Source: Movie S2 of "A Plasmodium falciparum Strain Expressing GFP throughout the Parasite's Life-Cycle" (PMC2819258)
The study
The authors made a transgenic line of the human malaria parasite Plasmodium falciparum, 3D7HT-GFP, and examine its growth, its infection of mosquitoes and its fluorescence at different life stages. A GFP cassette driven by the parasite's EF1α promoter was inserted into the Pf47 locus of strain 3D7.

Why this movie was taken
It is an ex vivo observation of sporozoites, the stage found in the mosquito salivary gland. A salivary gland was taken from an Anopheles stephensi mosquito 18 days after infection, resuspended in Matrigel and imaged for about 6 min. No drug or other treatment is mentioned. Single panel; green is GFP made by the parasites. No other marker is described for this movie. The printed clock (h:min:s) runs from 0 to 5 min 56.8 s over 120 frames, so about 3 s apart if evenly spaced. Scale bar 20 µm.

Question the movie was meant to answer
Can individual sporozoites be followed by their GFP in this preparation, and what, if anything, do they do over time?

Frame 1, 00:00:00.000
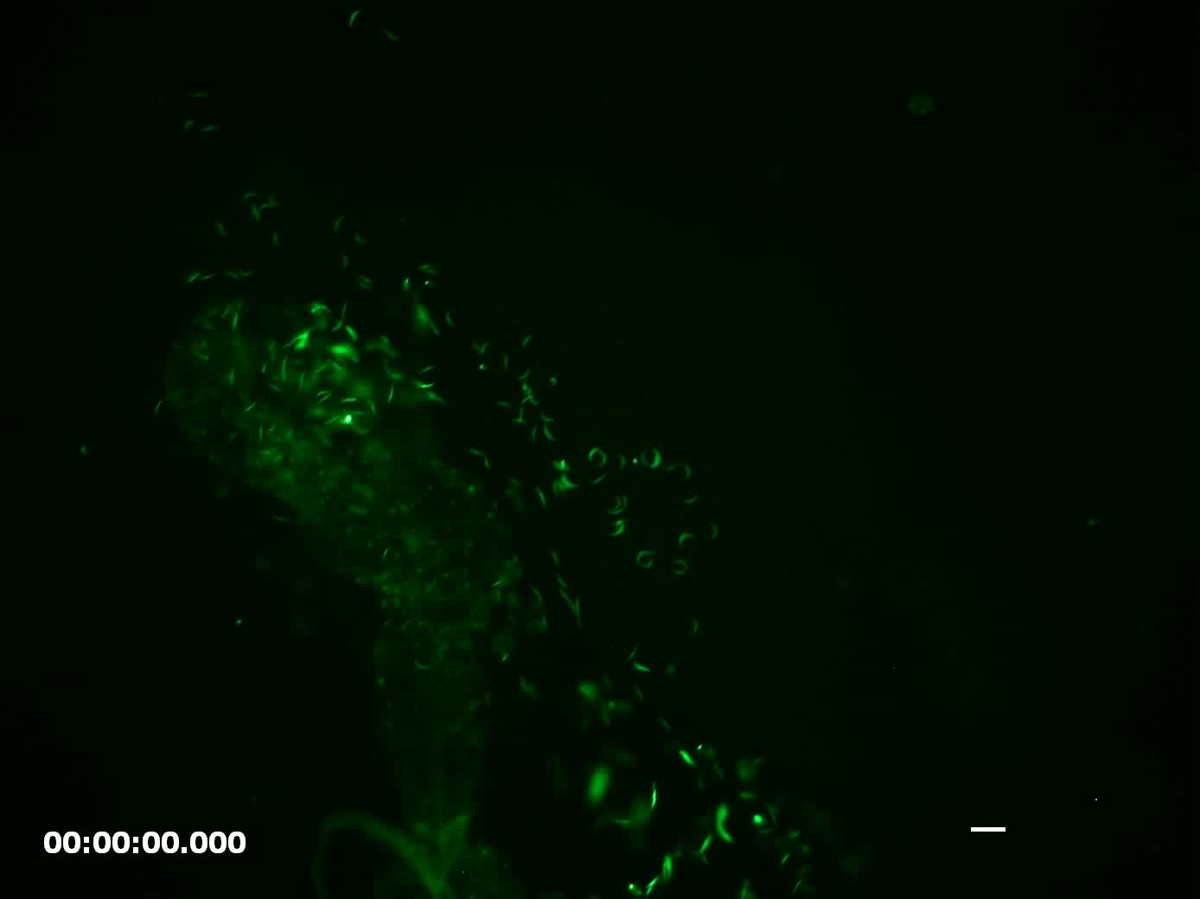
The parasites here are *Plasmodium falciparum* sporozoites, the slender, crescent-shaped cells a mosquito injects when it bites. Having invaded the salivary gland, they wait in its secretory cells and cavities until saliva carries them into skin. From other work, sporozoites move without cilia or shape change: an actin-myosin motor beneath the plasma membrane pulls surface adhesins such as TRAP rearward, and the curved, polarised cell glides forward, in circles on flat surfaces and along helical paths in gels. Matrigel offers a matrix to grip, so the movie asks whether EF1α-driven GFP marks single parasites well enough to reveal such movement.

At this point the gland still holds many sporozoites, crowded at the rounded end of what is probably a lobe, where they overlap and blur out of focus. The dim glow of the lobe itself may mix gland autofluorescence with deeper parasites. Many others already lie outside it, probably released by dissection, and resolve as separate crescents roughly 10 µm long, so GFP is sufficient to pick out individuals. Beside the gland, several appear as open or nearly closed rings. These could be strongly curved cells or cells circling during the exposure; a single frame cannot establish motility.

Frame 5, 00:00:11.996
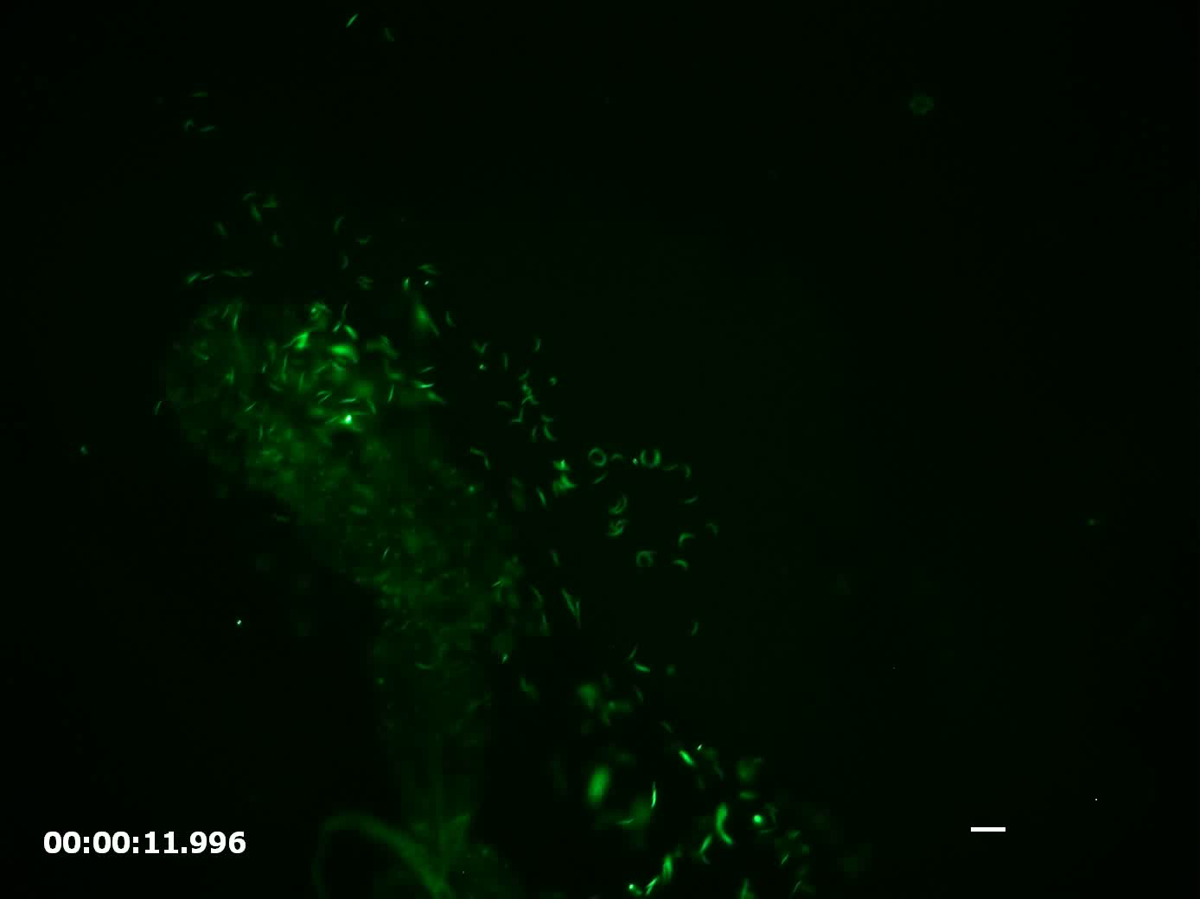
Some of the released sporozoites are now moving, and the pattern is that of circular gliding. Beyond the lobe tip, a single curved parasite has run most of the way around a loop about 7 µm across in 12 s, clockwise as viewed and at roughly 1.5 µm/s, while crescents beside it held still, so drift cannot explain it. That speed fits the 1–2 µm/s reported on glass (PMC12884444) and the 1.1 µm/s average of *P. falciparum* in human skin (PMC6748968). In the cluster beside the gland, one curved parasite's opening has turned from the side to the top, and a nearly closed ring near the outer edge has become a short crescent on the same circle. Closer to the gland, a single parasite has slid several micrometres.

The lone circling cell keeps its length as it moves, so smear during the exposure is small. Rings longer than one roughly 10 µm cell are therefore probably several parasites sharing a track.

Most sporozoites in the lobe, and many outside it, barely moved. They may be confined, inactive or poorly attached; GFP does not distinguish these.

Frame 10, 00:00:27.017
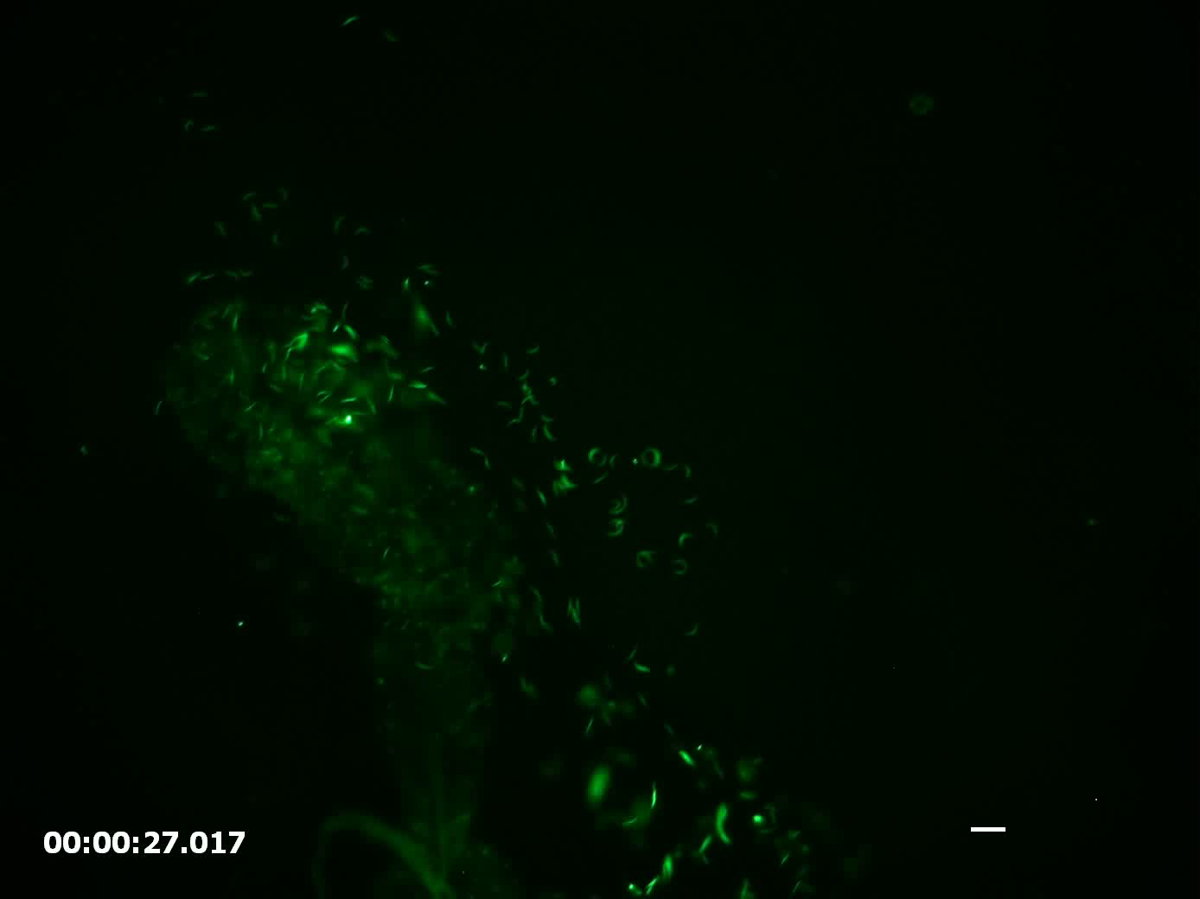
The released sporozoites keep circling locally, which strengthens the case for active gliding. In the cluster beside the gland, the ring that opened at its top has nearly closed, two neighbours now open sideways, and a crescent at the outer edge has spread into an open ring, each on essentially its old spot. The lone parasite that circled beyond the lobe tip has slowed on its loop. Turning in place is what a curved, polarised cell should do if its motor drives it around its own arc; currents would shift neighbours together.

The outer-edge loop carries roughly twice the GFP of the single-cell loops beyond the lobe tip, and the fullest rings carry several times as much. Each therefore probably holds two or more parasites following one another on a circumference of about 22 µm, and an arc widens into a ring when they spread out along it.

A few parasites nearer the gland have also shifted or turned, but most, including those packed in the lobe, stay put. Activity therefore differs between cells; local adhesion, confinement and viability remain possible reasons.

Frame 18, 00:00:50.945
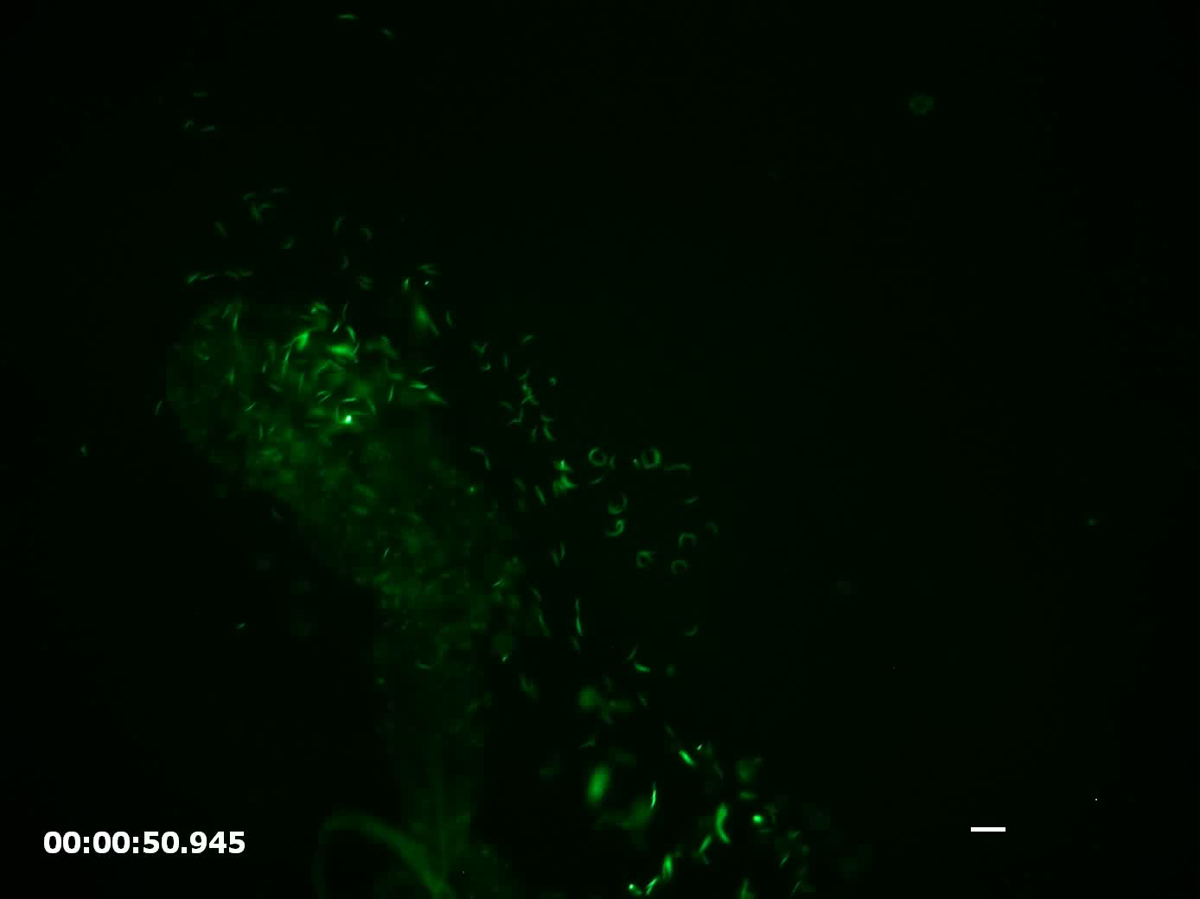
Gliding now carries some sporozoites along straight paths as well as around circles. Next to the gland, the narrow V proves to hold three parasites: a dim one has pulled out and run about 13 µm ahead at close to 0.9 µm/s, a bright one follows far more slowly, and the third stays behind. Above them, another parasite slid down to a lone cell and stopped beside it by about 0:33. Beyond the lobe tip, a crescent that had been still began circling at about 0:30, while its neighbour, which circled earlier, has parked. Cells thus start and stop independently, as stop-and-go gliders do in human skin (PMC6748968), and nothing suggests bulk flow.

In the cluster, the arcs keep changing their openings on the same spots, and one nearly closed ring now has a clear gap, as expected of cells following a fixed curvature.

On the gland's other side, an isolated bright point abruptly became a dim, short streak between about 36 and 39 s. If this is a sporozoite, it probably tipped from end-on to lying flatter, or left focus; GFP loss would not explain the new shape. Parasites packed in the lobe remain largely still.

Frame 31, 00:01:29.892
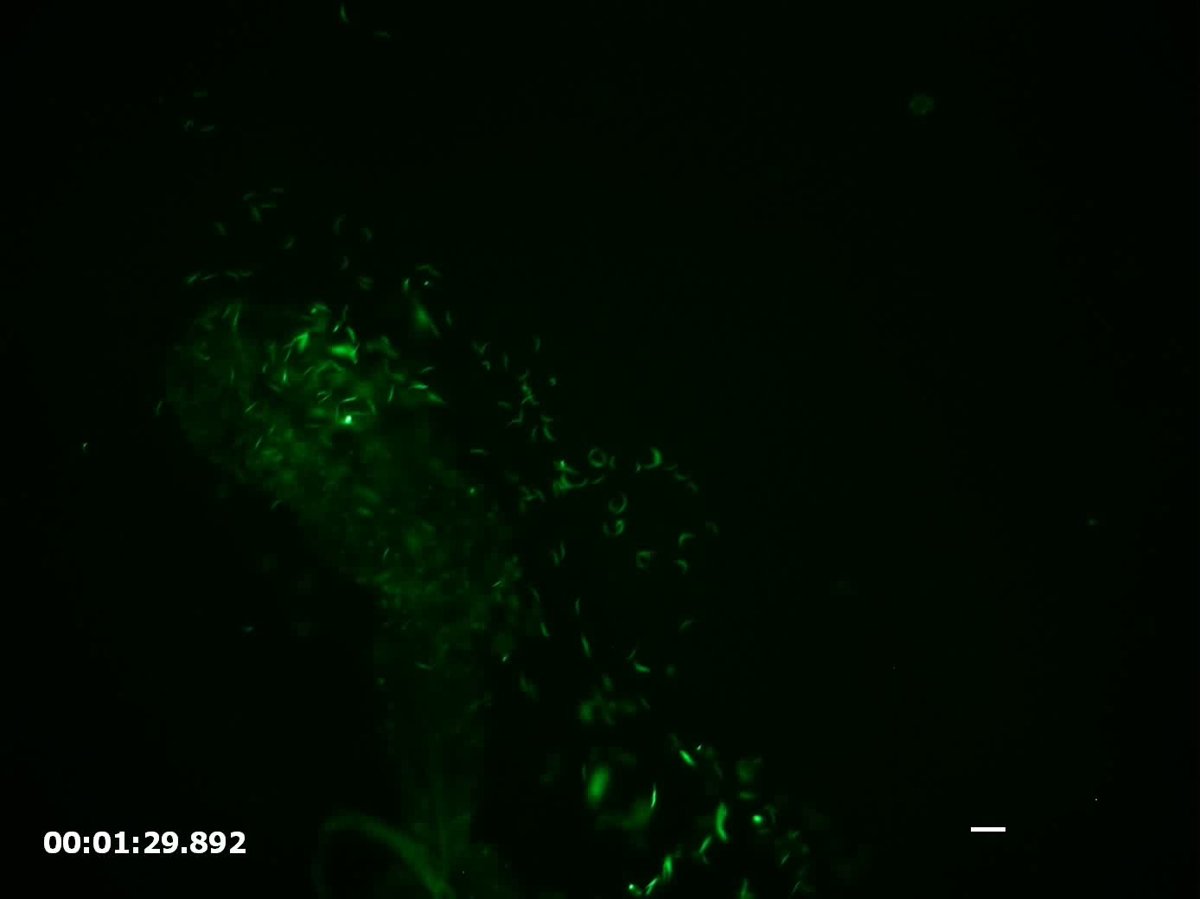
The parasites on one loop bunch and spread while others travel. In the cluster, the nearly closed ring at its gland-distant edge has thinned to a single crescent, and two lower arcs have shortened, all still on their own spots. The total GFP of the thinned loop hardly changed, so its parasites probably parked on top of one another instead of leaving the focal plane or the track.

Beside the gland, a profile too long for one sporozoite has separated into two parasites lying roughly in line, as the bright one slides along its long axis down the path the dim leader took; the leader has reached a blurred clump farther on. Nearer the lobe, one of two touching cells pulled away from its partner at about 1:03, shone as a point from 1:12 to 1:21 and blurred as it moved on, so it probably steered through the gel's depth, end-on for a while.

On the gland's other side, an isolated parasite shifted only about 4 µm. Most lobe parasites again held still, so obvious travel remains mainly among released cells.

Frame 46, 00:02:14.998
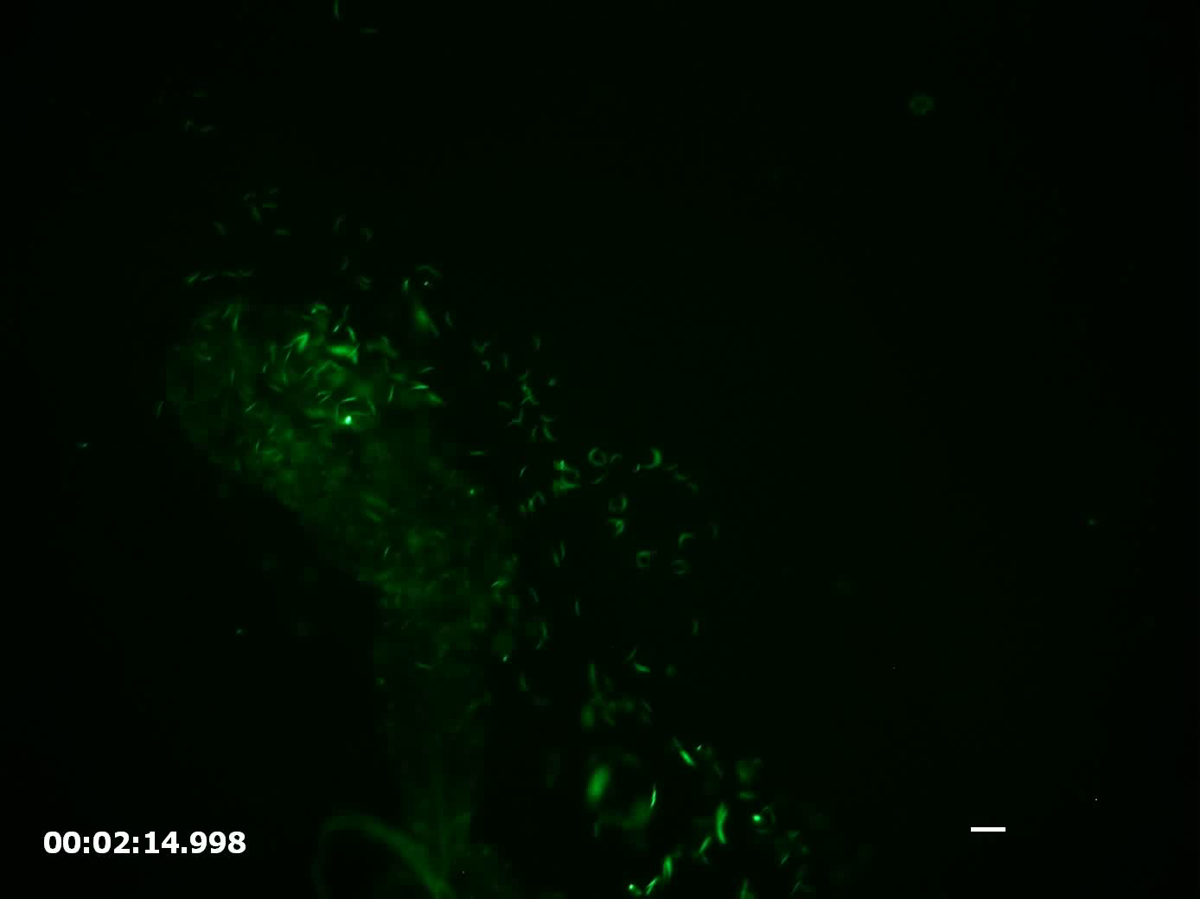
Circular gliding persists past two minutes, in bouts and in both directions. At the cluster's gland-distant edge, parasites parked as a crescent have moved off clockwise and spread into a ring again on the same spot. At the cluster's far side, a single short crescent parked since early in the movie swept most of a lap counterclockwise in the last 12 s. Beyond the lobe tip, a single crescent alternates quick turns with slow creep. *P. falciparum* turned equally often in both senses in human skin (PMC6748968), whereas flat supports favour one (PMC12884444); cells here may be gripping differently oriented surfaces. Neighbouring parasites stay fixed throughout, so drift is not responsible.

Beside the gland, the leading bright cell of the in-line pair is now about 16 µm farther along its long axis, while its partner barely moved. That net 0.35 µm/s fits directed but slow gliding. The parasite that left its partner near the lobe has come back into focus farther out and paused.

Across the gland, the isolated parasite flashed to a bright point near 1:36, then dimmed again and crept about 5 µm, supporting tipping end-on, through active turning or loose tumbling. Most lobe parasites remain still.

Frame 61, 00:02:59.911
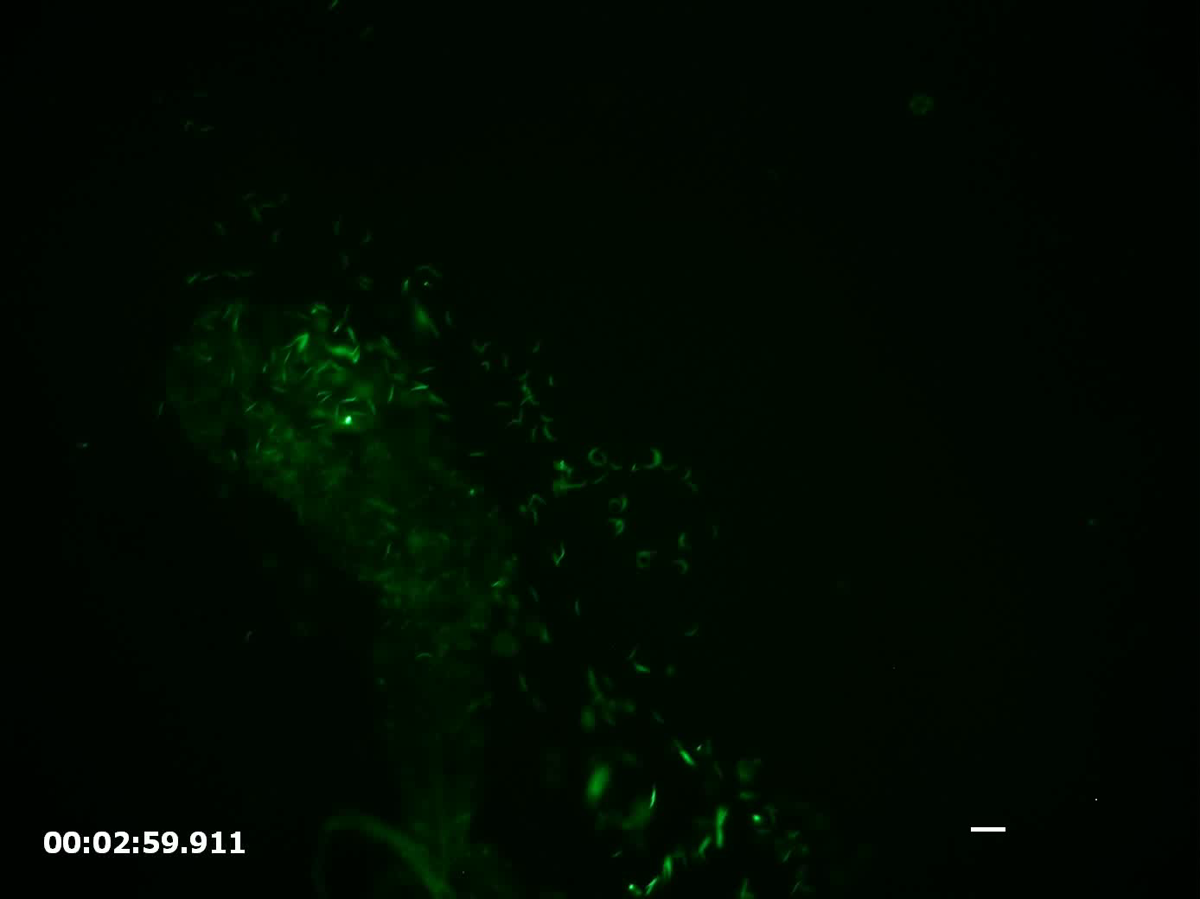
Gliding now takes some parasites tens of micrometres and others around their own arcs. Among the released cells beside the stalk, one ran about 40 µm in 24 s, roughly 1.6 µm/s. Nearer the lobe, a parasite, probably the one that left its partner earlier, threaded through a group of stationary cells, covered more than 20 µm within a few seconds of 2:39 and by 2:45 stopped against a resting pair, which became a brighter V.

A curved cell overlying the gland's narrow stalk, parked until about 2:36, glided clockwise half-way around its loop: it was upright in the plane at 2:45 and lay on the loop's opposite side by 2:54, keeping its crescent shape. Whether it is inside the tissue or on its surface is unclear, but parasites over the gland can move too, although most in the lobe hold position.

In the cluster, the refilled ring at the gland-distant edge has opened into a crescent again and its neighbour has reoriented. Across the gland, the isolated parasite went from point to streak between about 2:36 and 2:48, creeping roughly 5 µm overall. A bright point at the stalk's edge faded from 2:33 to 2:45, perhaps by similar tipping.

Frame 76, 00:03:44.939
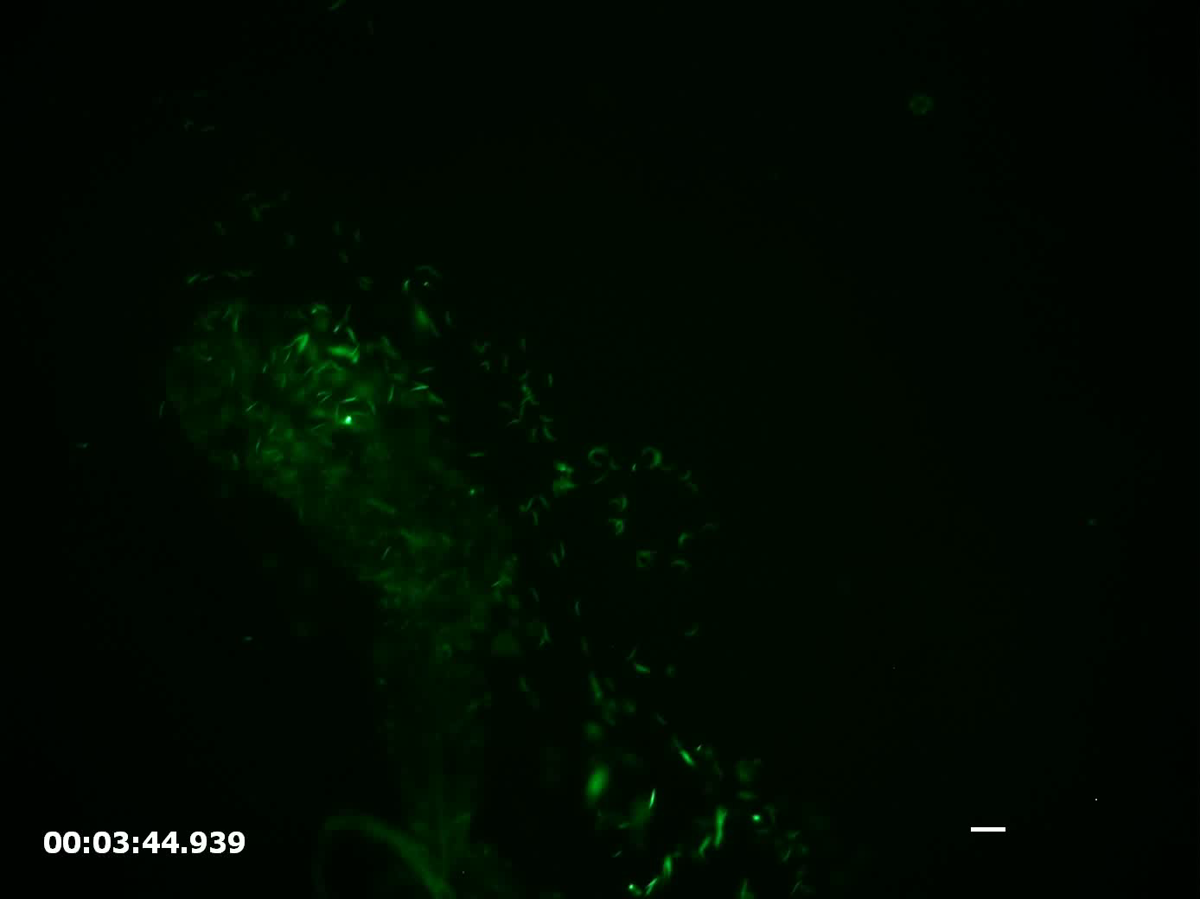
Gliding continues past three and a half minutes, with long runs and full laps separated by rests. The parasite that had stopped at the V moved off again at about 3:09, slid past a stationary cell lying in its way and covered nearly 50 µm by 3:45, about 1.3 µm/s; its departure narrowed the V back to the resting pair. It follows much the same line as the cells that left this site earlier, perhaps guided by the gel or by material they left behind.

The parasite overlying the gland stalk slid on slowly until about 3:27, then curled round a second, tighter-looking loop, blurring as it went, and shows as a small ring with a bright top at 3:45. It is now turning counterclockwise, so its path bends both ways and probably dips through depth.

In the cluster, one lone crescent ran nearly two counterclockwise laps between 3:00 and 3:30, then slowed, and neighbouring arcs changed their openings on the same spots.

Across the gland, the isolated parasite brightened to a compact spot, then lay flat and dimmer by 3:45, with little net travel. Most lobe parasites still hold position, though a few blurred, deeper ones have crept slowly along the tissue.

